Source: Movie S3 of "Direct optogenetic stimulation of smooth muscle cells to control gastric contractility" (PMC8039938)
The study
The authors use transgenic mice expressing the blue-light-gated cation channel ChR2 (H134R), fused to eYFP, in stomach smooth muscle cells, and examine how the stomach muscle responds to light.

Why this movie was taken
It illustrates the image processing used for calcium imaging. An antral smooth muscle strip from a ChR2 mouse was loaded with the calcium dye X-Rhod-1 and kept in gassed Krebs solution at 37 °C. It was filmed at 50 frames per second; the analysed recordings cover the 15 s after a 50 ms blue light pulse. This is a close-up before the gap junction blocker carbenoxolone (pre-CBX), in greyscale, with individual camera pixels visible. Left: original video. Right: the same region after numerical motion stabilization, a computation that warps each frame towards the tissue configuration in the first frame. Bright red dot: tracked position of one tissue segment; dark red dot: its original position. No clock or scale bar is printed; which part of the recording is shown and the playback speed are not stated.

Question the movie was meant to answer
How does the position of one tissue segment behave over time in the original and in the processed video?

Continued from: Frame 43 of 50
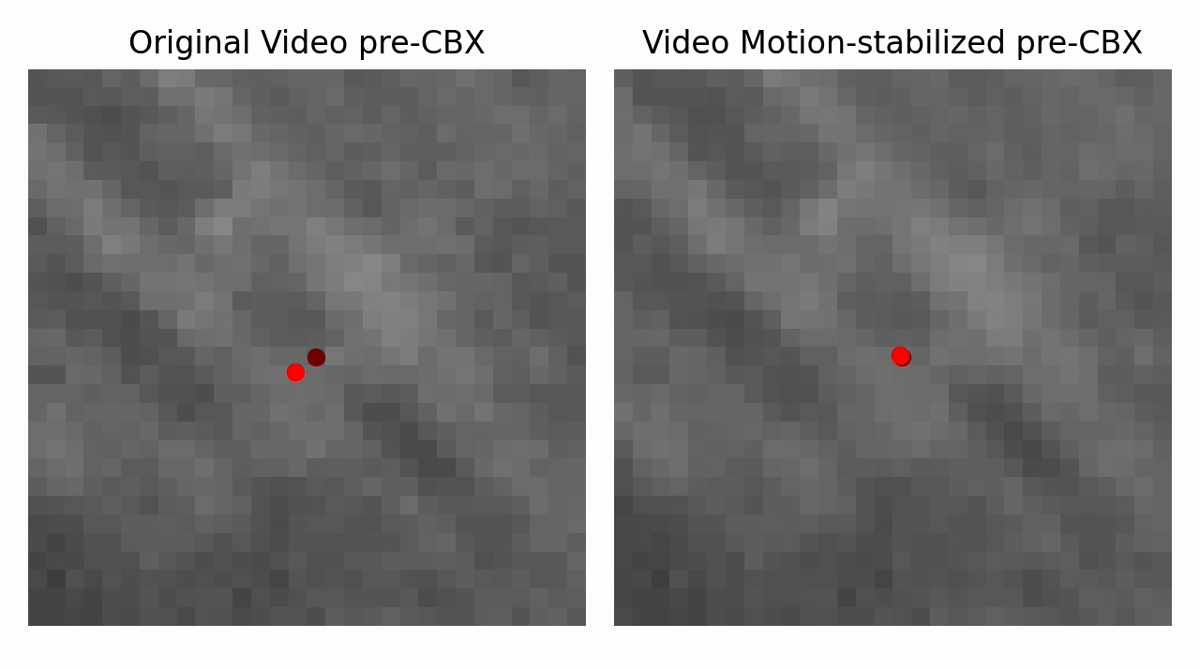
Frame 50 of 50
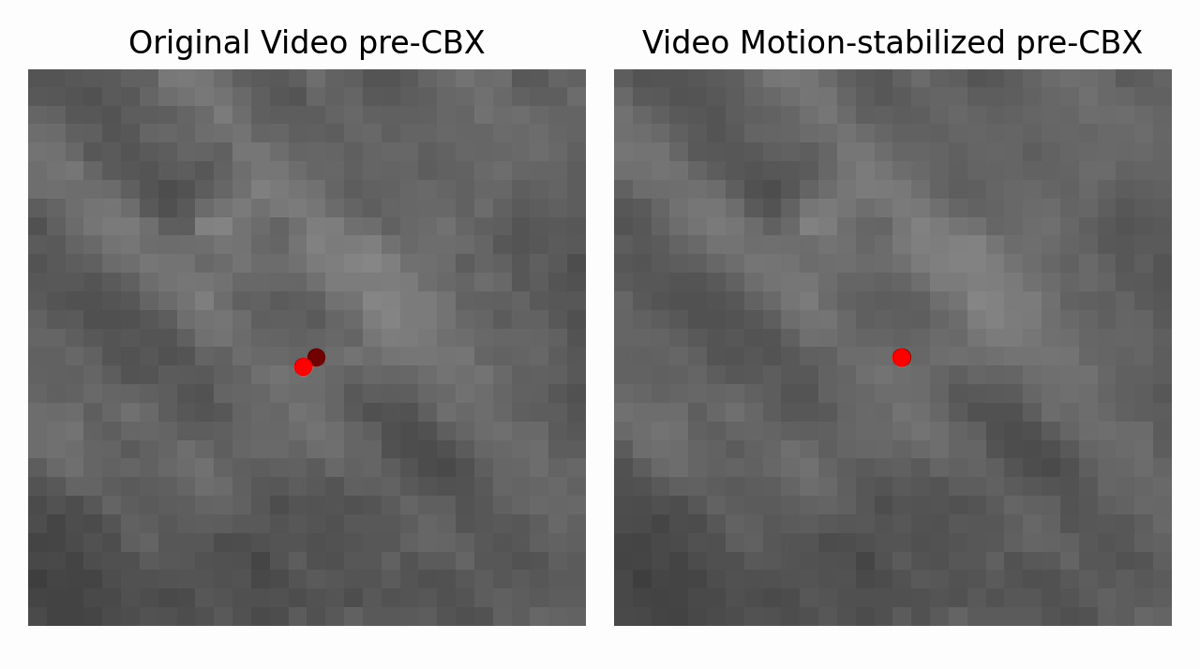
The muscle has almost finished relaxing when the movie ends, but this patch is not quite back at rest. The tracked segment closes from about 1.4 to just under 0.9 camera pixels from its reference, undoing nearly nine-tenths of its peak displacement. Its steps average about 0.07 pixel, and the remaining distance has shrunk by roughly a third over each of the last three similar stretches. That near-exponential decay fits viscoelastic recoil toward a resting position close to the reference, with little residual tone, although slow calcium removal and cross-bridge detachment could look similar.

The whole course, a quick pull and a slower return along one line, with X-Rhod-1 rising and falling alongside, fits one calcium-driven contraction-relaxation cycle, but does not reveal whether light or a slow wave triggered it. X-Rhod-1 no longer falls in these frames and drifts up slightly, to about 2% above its start; a new calcium rise may be beginning, but the change is small and the segment has not yet turned outward again. In the stabilized view the segment now covers its reference, so a fixed pixel samples essentially the same tissue; contraction could still alter brightness through thickness or focus.

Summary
In antral muscle, depolarization from slow waves or light-opened ChR2 opens calcium channels. Calcium then activates myosin, and gap junctions spread the excitation between cells. Over this movie, the tissue goes through what looks like one contraction and an almost complete relaxation, accompanied by one rise and fall of X-Rhod-1. The tracked segment leaves its reference by frame 4, is pulled at about one camera pixel per frame to about five pixels by frame 8, and slows to just under seven by frame 12. It peaks at just over seven pixels near frame 14 and has turned back by frame 19, probably as myosin is dephosphorylated and stretched tissue recoils. The return is slower, reaching about 2 pixels at frame 36 and just under 0.9 at frame 50. The neighbouring bands travel with the segment, so this patch is mainly carried. In the stabilized view, X-Rhod-1 brightens throughout the patch from frame 3, by about 4% at frame 6 and 7-8% at frames 13-18, then falls to within 1-2% of its start by about frame 41. This probably reports calcium, with some possible contribution from thickness or focus. Real times, and whether light or a slow wave triggered the contraction, cannot be determined.

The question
The movie answers this clearly for this one segment. In the original video, the segment makes an out-and-back excursion along nearly one line: at its reference in frame 1, about five pixels away in frame 8, past its peak in frame 19, about two pixels away in frame 36, and not quite home in frame 50. In the processed video, it stays within about 0.3 pixel of its reference, with the largest offsets during strong displacement (about frames 7-14) and almost none by frame 50. Stabilization therefore removes about 95% of the tracked motion at its peak. The gain for calcium imaging is direct: a fixed spot at the segment's original position brightens by about 25% in the original video, because a brighter band slides over it, but the tracked tissue itself brightens by only about 9%. The movie does not show equal accuracy elsewhere, after carbenoxolone, or for brightness changes caused by thickness or focus.

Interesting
First, the segment moves mostly across the bands, which keep their spacing. The paper's wider view of this strip (Movie S2) shows the bands as long parallel bundles and the movement growing toward one free edge, which is drawn inward. Another layer or distant muscle therefore probably pulls this patch. I am confident of the joint movement, less so of its source. Wide-field strain maps with stained muscle layers, or local illumination of ChR2, could locate the active muscle.

Second, the return decays nearly exponentially, with the remaining distance falling by about a third every seven late frames. Through most of the return X-Rhod-1 falls in parallel, so calcium removal may set the pace; in the last stretch it has levelled while the tissue still creeps back, which suits viscoelastic recoil or slow cross-bridge detachment. My confidence is moderate. Timed force recordings with myosin phosphatase inhibition, compared with passive stretch-release in calcium-free solution, could separate them.

Third, X-Rhod-1 and movement start together, and the rise of brightness leads by less than one frame. Calcium should lead force, so either the frames are too widely spaced to show the lead or part of the brightening comes from the contraction itself; in contracting uterine muscle, thickness changes are a recognised confounder for non-ratiometric calcium dyes (PMC4280886). Bright blurred tissue beside the muscle strip does not brighten in the wider view, so a general change in illumination is unlikely. I am confident of the brightening, moderately so that it is mostly calcium. A calcium-insensitive reference dye and an L-type channel blocker, with traces aligned to the light pulse, would test this.

